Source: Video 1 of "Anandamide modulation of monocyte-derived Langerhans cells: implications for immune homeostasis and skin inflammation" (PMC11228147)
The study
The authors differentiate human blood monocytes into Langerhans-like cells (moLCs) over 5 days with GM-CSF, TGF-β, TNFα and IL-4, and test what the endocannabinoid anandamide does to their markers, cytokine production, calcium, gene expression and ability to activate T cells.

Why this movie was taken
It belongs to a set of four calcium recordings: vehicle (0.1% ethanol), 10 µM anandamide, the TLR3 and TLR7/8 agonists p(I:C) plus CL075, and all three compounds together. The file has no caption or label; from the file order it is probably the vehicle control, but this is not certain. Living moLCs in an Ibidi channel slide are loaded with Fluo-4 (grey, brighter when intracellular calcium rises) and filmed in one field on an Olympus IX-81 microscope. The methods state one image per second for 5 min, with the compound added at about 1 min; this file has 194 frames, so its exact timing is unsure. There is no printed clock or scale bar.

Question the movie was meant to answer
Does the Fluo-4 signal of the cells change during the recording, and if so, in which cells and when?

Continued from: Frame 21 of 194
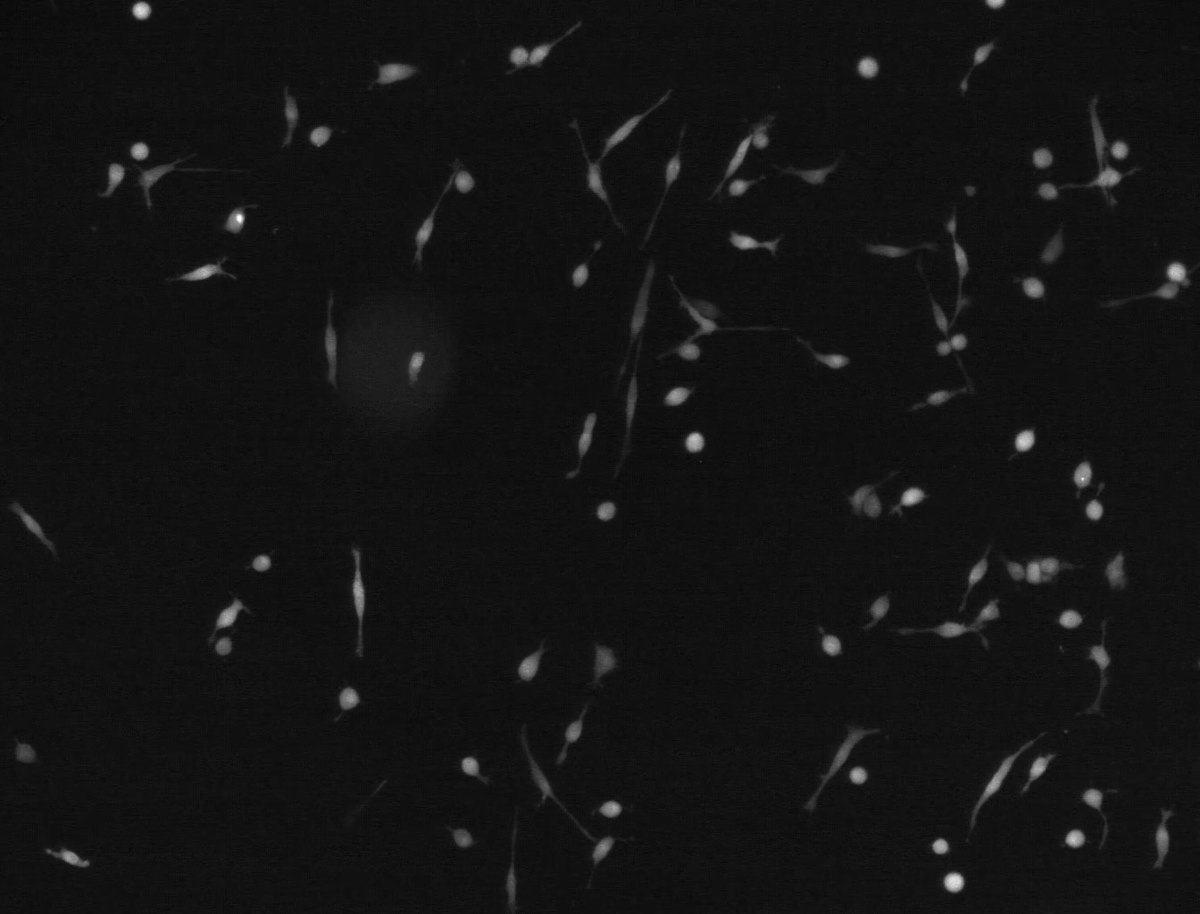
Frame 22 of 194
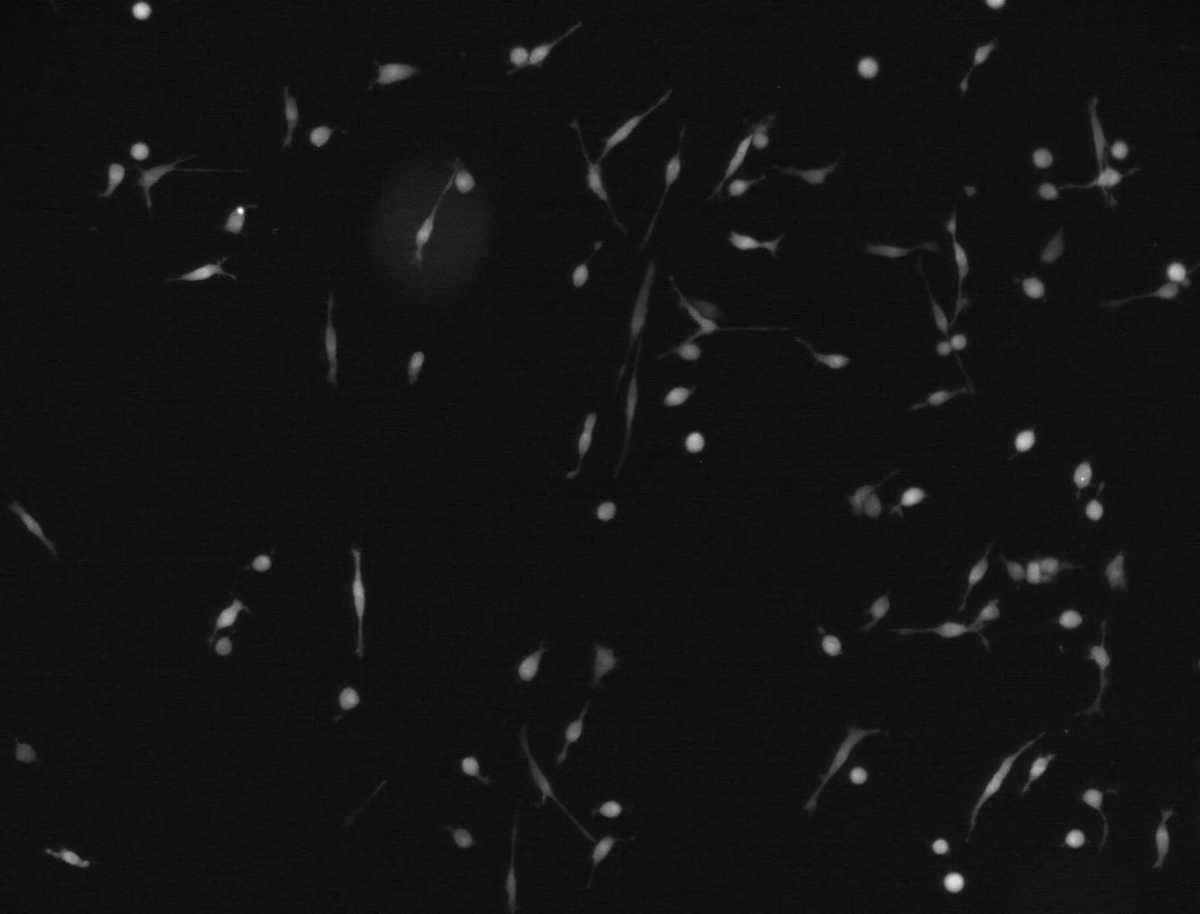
The attached cells still keep calcium at rest, and the residual flow is probably slowing. The broad glow has moved about seven cell-body widths, after roughly ten and eight in the two previous intervals. That shortening fits a suspended cell or clump in decelerating medium, if frames are evenly spaced. The small oval cell it has left looks essentially as bright as before, so the glow had added background without provoking a response. It now lies over the spindle-shaped cell whose long process reaches a round neighbour, so any small gain there needs the same caution.

The compact bright spot has moved to its cell's upper edge, at the base of a thin process, again nearly in the glow's direction. The cytoplasm it left is evenly dim, with no spreading rise, which strengthens the case for a particle pushed over the surface rather than local calcium release.

The other anchored cells keep their shape and Fluo-4 brightness, so no response is visible yet.

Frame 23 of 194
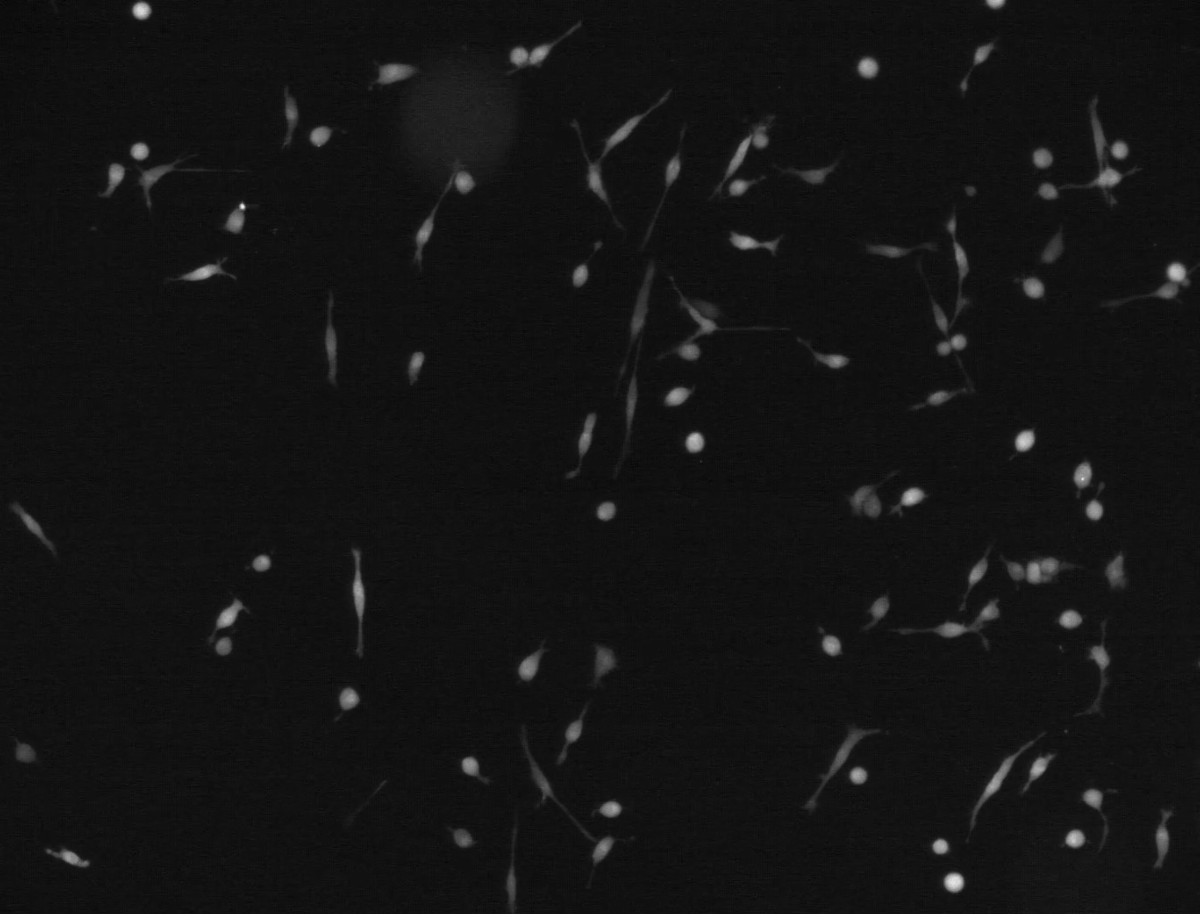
The attached cells still rest at steady calcium, and the medium around them is probably still slowing. The broad glow has moved between five and six cell-body widths, about a quarter less than in the last interval, continuing the decline expected of a suspended cell or clump in a decelerating stream. The spindle-shaped cell it has left keeps its shape and shows no lasting brightening, so the overlying light provoked no response there. The glow's lower rim now reaches the round neighbour at the tip of that cell's process, so any small gain there would again be background.

The compact spot has edged just beyond its cell's outline, to the base of the thin process, and the body beneath is evenly dim. A signal in the cell body could not leave it like this, so a particle on the surface, perhaps slowed by contact with the process, is now clearly the best reading. Its step is shorter than before, which fits either contact or weaker flow.

No anchored cell shows a calcium rise, though a slower receptor-driven response remains possible.

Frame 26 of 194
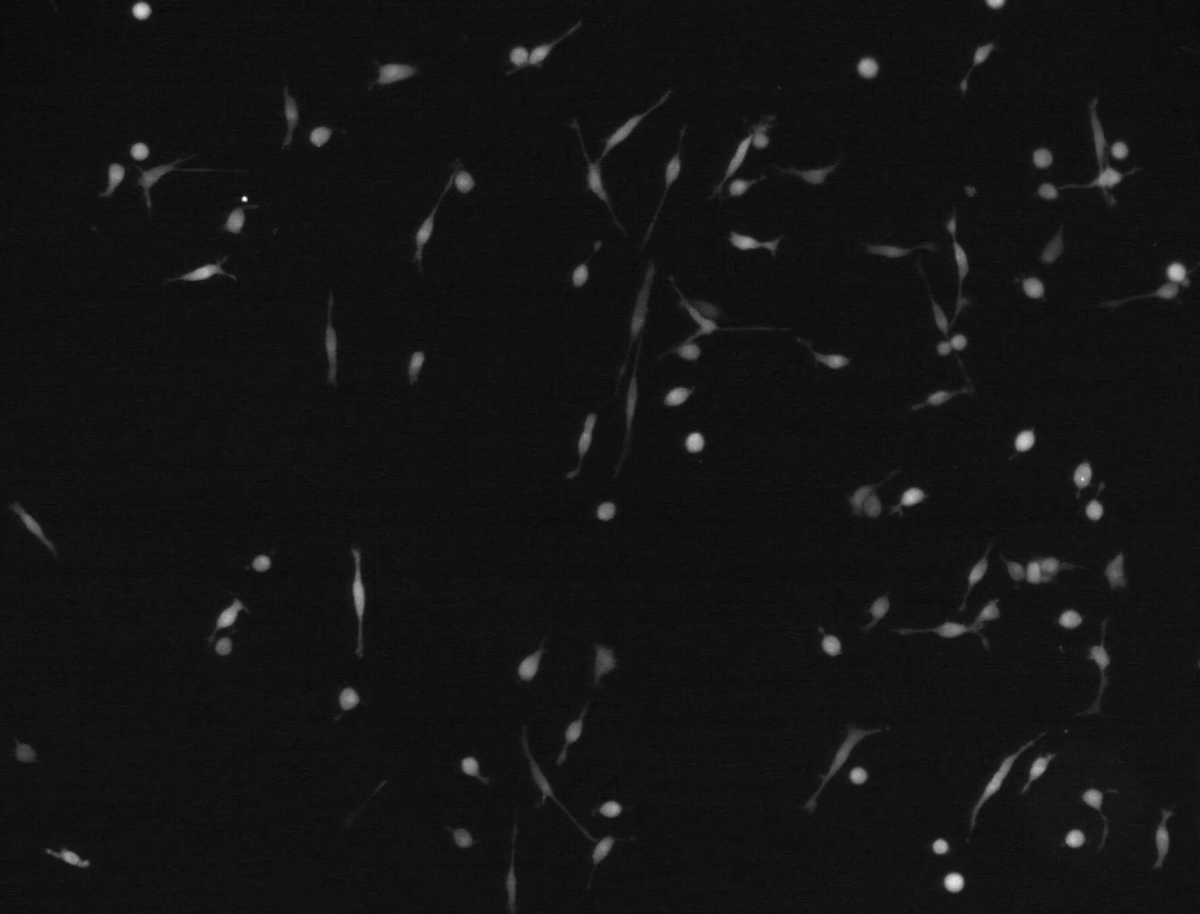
The attached cells show no fast calcium response, now 11 frames after the flow began. The typical cell is only about 2% brighter against its surroundings, and much of that may come from the darker medium around it rather than from calcium. In other cells, channel opening or IP3-driven release often raises calcium within seconds. If frames are one second apart, this argues against a fast, shared response to whatever the fresh solution carried, though not against a delayed one. It would also fit a vehicle addition.

The medium is probably still slowing: the broad glow passes out of the field in steps shorter than before, and the round cell beneath its former rim keeps its brightness. A second, fainter glow seems to drift slowly over the round cells near the lower right corner, so small gains there need the same caution.

The compact spot creeps clear of its cell and past the thin process, leaving a dark gap. Nothing holds it firmly, and its separation from the cytoplasm all but excludes calcium release in the cell body.

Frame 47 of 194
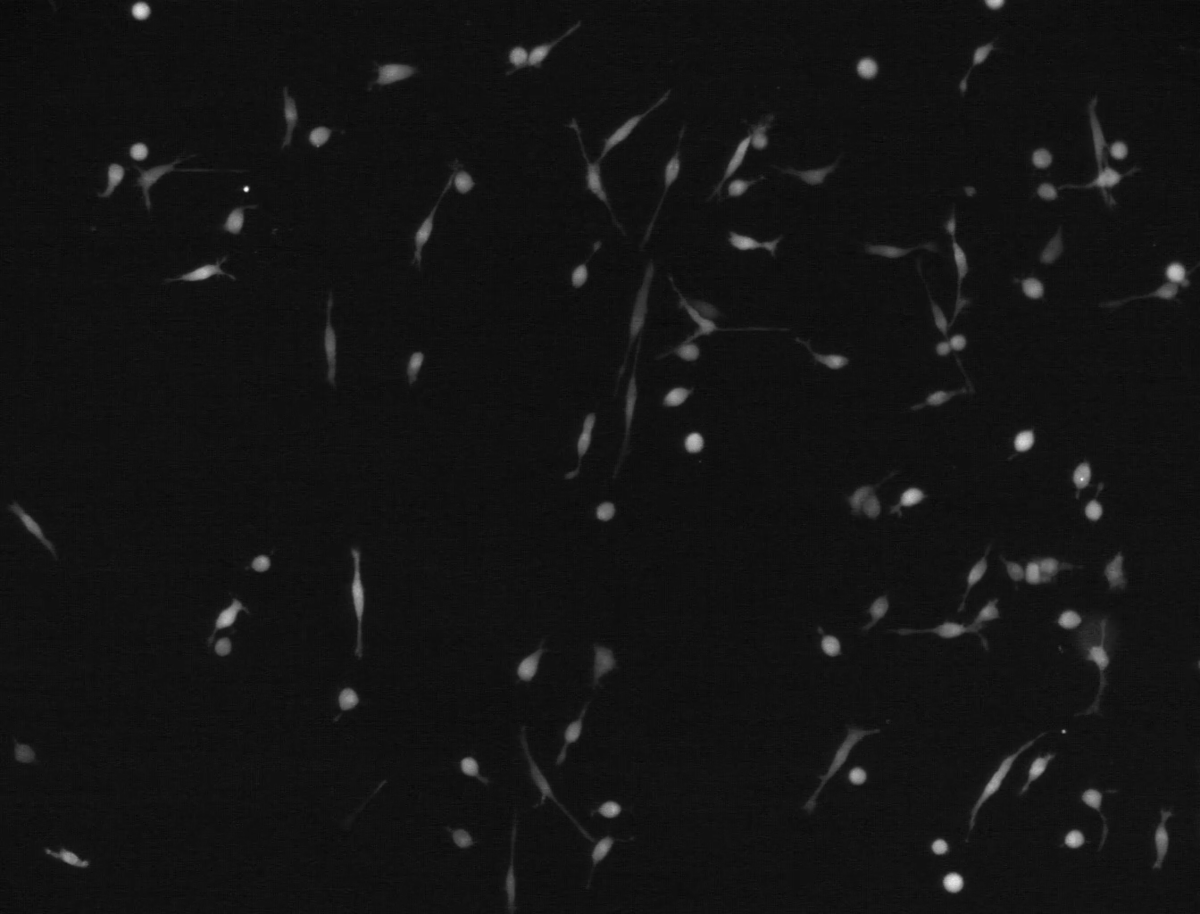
Most attached cells stay close to their resting calcium through 32 frames after the flow began, while the medium nearly stops and a suspended cell settles among them. The second glow drifts slowly onto the cell with the long bent process, shrinking from a broad, faint disc to a smaller, brighter patch. Defocused light tightens this way as an object approaches focus, so a loosely held cell is probably sinking. Its slowing fits both easing flow and the slower fluid near the channel floor. The extra light over that cell is therefore not a calcium rise.

A tiny point lying just off the tip of a spindle-shaped cell's process brightens several-fold within three frames (41–43), then fades over about ten, in a fixed place and without the cell body changing. Abrupt rise and slower decay are the shape of a calcium transient, so a small dye-filled fragment or thin process end may be signalling. A particle turning or shifting in focus could look similar.

The typical cell is now about 3% brighter than at the start, too little and too gradual to call a response. The spindle-shaped cell in the small three-cell cluster is a little ahead, up about 13%, without changing shape. No abrupt shared response has occurred; that still fits vehicle, but does not identify the treatment.

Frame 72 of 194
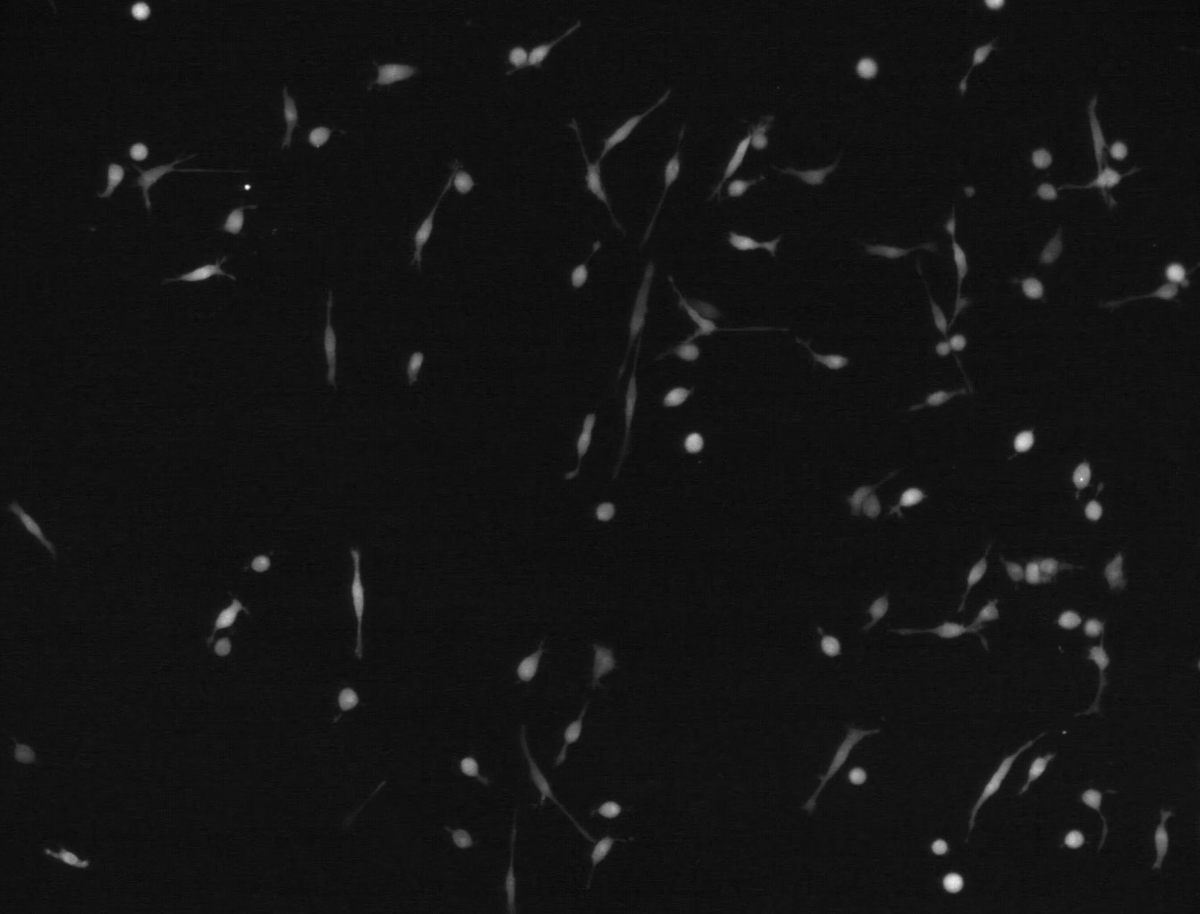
The suspended cell has landed, and most attached cells remain near resting calcium, 57 frames after the flow began. The glow over the cell with the long bent process contracts steadily and by frame 59 is a compact round body beside that cell's upper end. This confirms a cell sinking into the focal plane. Its growing brightness is light being gathered into focus, not a calcium rise, and its signal is now like that of its round neighbours, so it probably has an intact membrane.

The landed cell then slides about a third of its width toward the neighbouring round cell by frame 72, so it rests loosely in medium that is almost still. The bent cell beneath shows no lasting brightening, so neither the contact nor the landing provoked a visible response. The tiny point near the spindle-shaped cell's process tip stays at an intermediate brightness without a new flash.

The typical cell has gained a further 1%, to about 5% above its start. The gain is gradual and the processes do not move, so it could be slow calcium creep or continued conversion of loaded dye. It lacks the abrupt onset expected of a receptor response shared by the population.

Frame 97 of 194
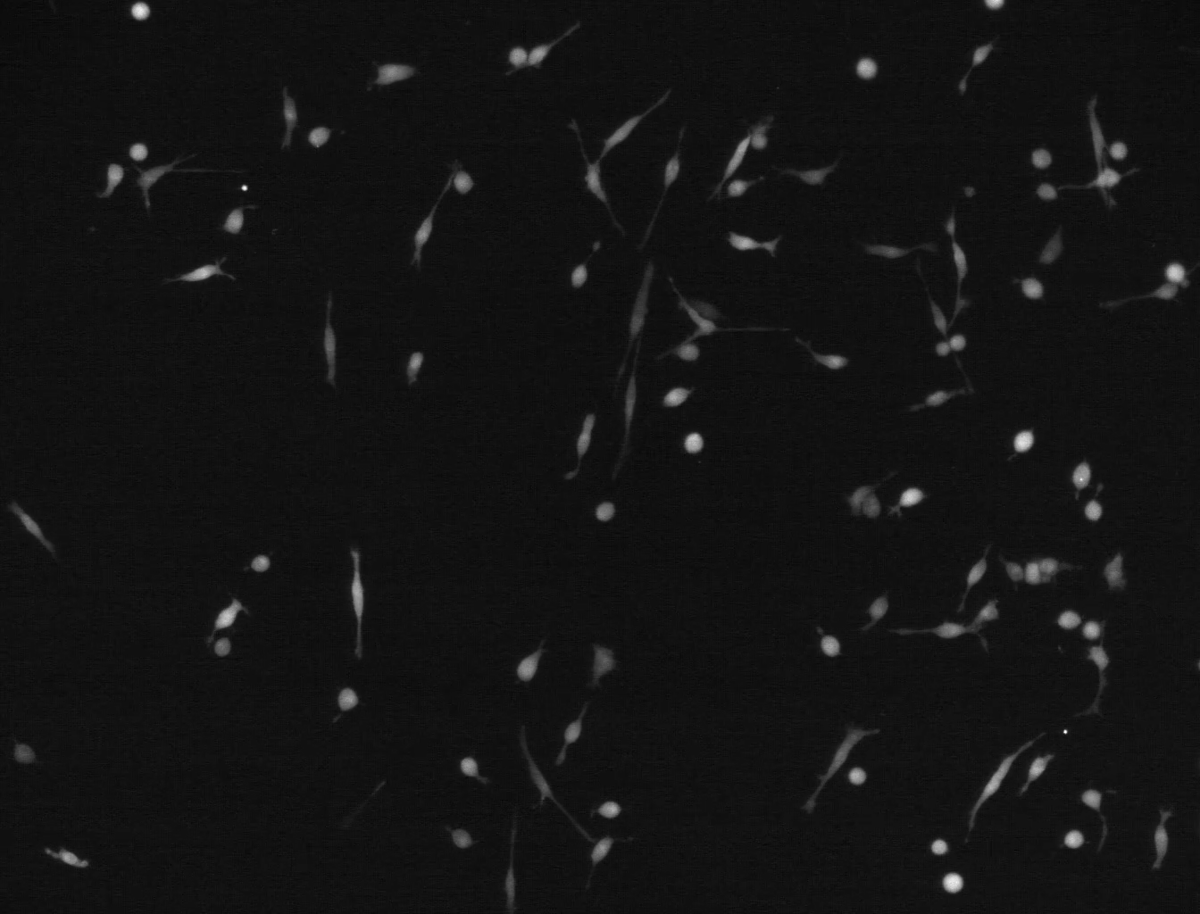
The attached cells are drifting slowly brighter rather than staying flat, 82 frames after the flow began. The typical cell is about 5% above its starting Fluo-4, and roughly one in five has passed 10%. The isolated round cell between the two-lobed dim cell and the oval cell with a bright point is up about 13%, and the spindle-shaped cell of the small cluster about 23%. The medium's light is steady and outlines stay sharp, so neither background nor focus explains the gain. Slow calcium accumulation, dye still being converted, or an effect of illumination are all possible. No cell shows a large, abrupt rise, and dye is clearly not being lost faster than signal is gained.

The tiny point near the spindle-shaped cell's process tip flashes again within two frames (91–92) and stays bright, in the same place and without spreading into the process or body. A second abrupt rise at a fixed spot again allows repeated calcium signals in a small dye-filled fragment, but debris turning in place is not excluded.

The landed cell edges slightly toward the bent cell, and the particle that left its cell earlier also shifts a little while anchored cells do not. Both are probably loosely held and nudged by faint residual motion of the medium, although early adhesion or crawling by the landed cell is possible.

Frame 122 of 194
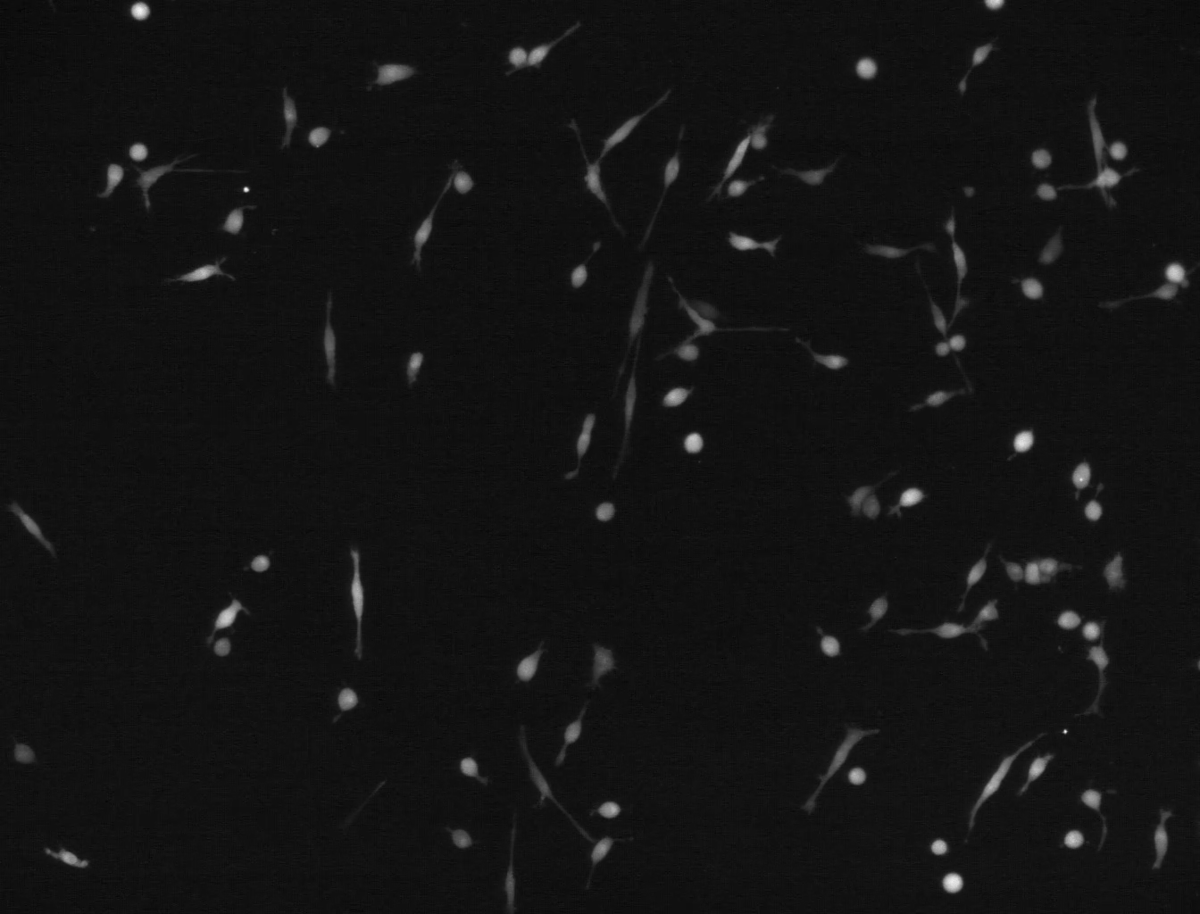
The slow brightening of the attached cells continues, 107 frames after the flow began, and it is uneven. The typical cell is about 7% above its starting Fluo-4 and nearly a third have passed 10%. The leaders are up 15–28%: the spindle-shaped cell of the small cluster, a dim stretched cell overlying a bright branched one, a spindle with a forked end, the oval cell near the centre of the field, and the isolated round cell beside the two-lobed pair. Some near neighbours hardly change. Such differences argue against a simple change in illumination, which would lift all cells alike. They fit cells whose pumps are being slowly outpaced by leak to different degrees, but unequal dye conversion could also produce them.

The rise has no clear onset and no cell jumps abruptly, so this is not the pattern of release triggered by a compound. It fits vehicle, but a treatment that acts slowly or on few cells could look the same.

The landed cell now stays beside the bent cell without a clear further shift; it may be adhering, or simply resting in nearly still medium. The free particle wobbles slightly without net travel. The point near the spindle-shaped cell's tip dims and re-brightens in place without spreading.

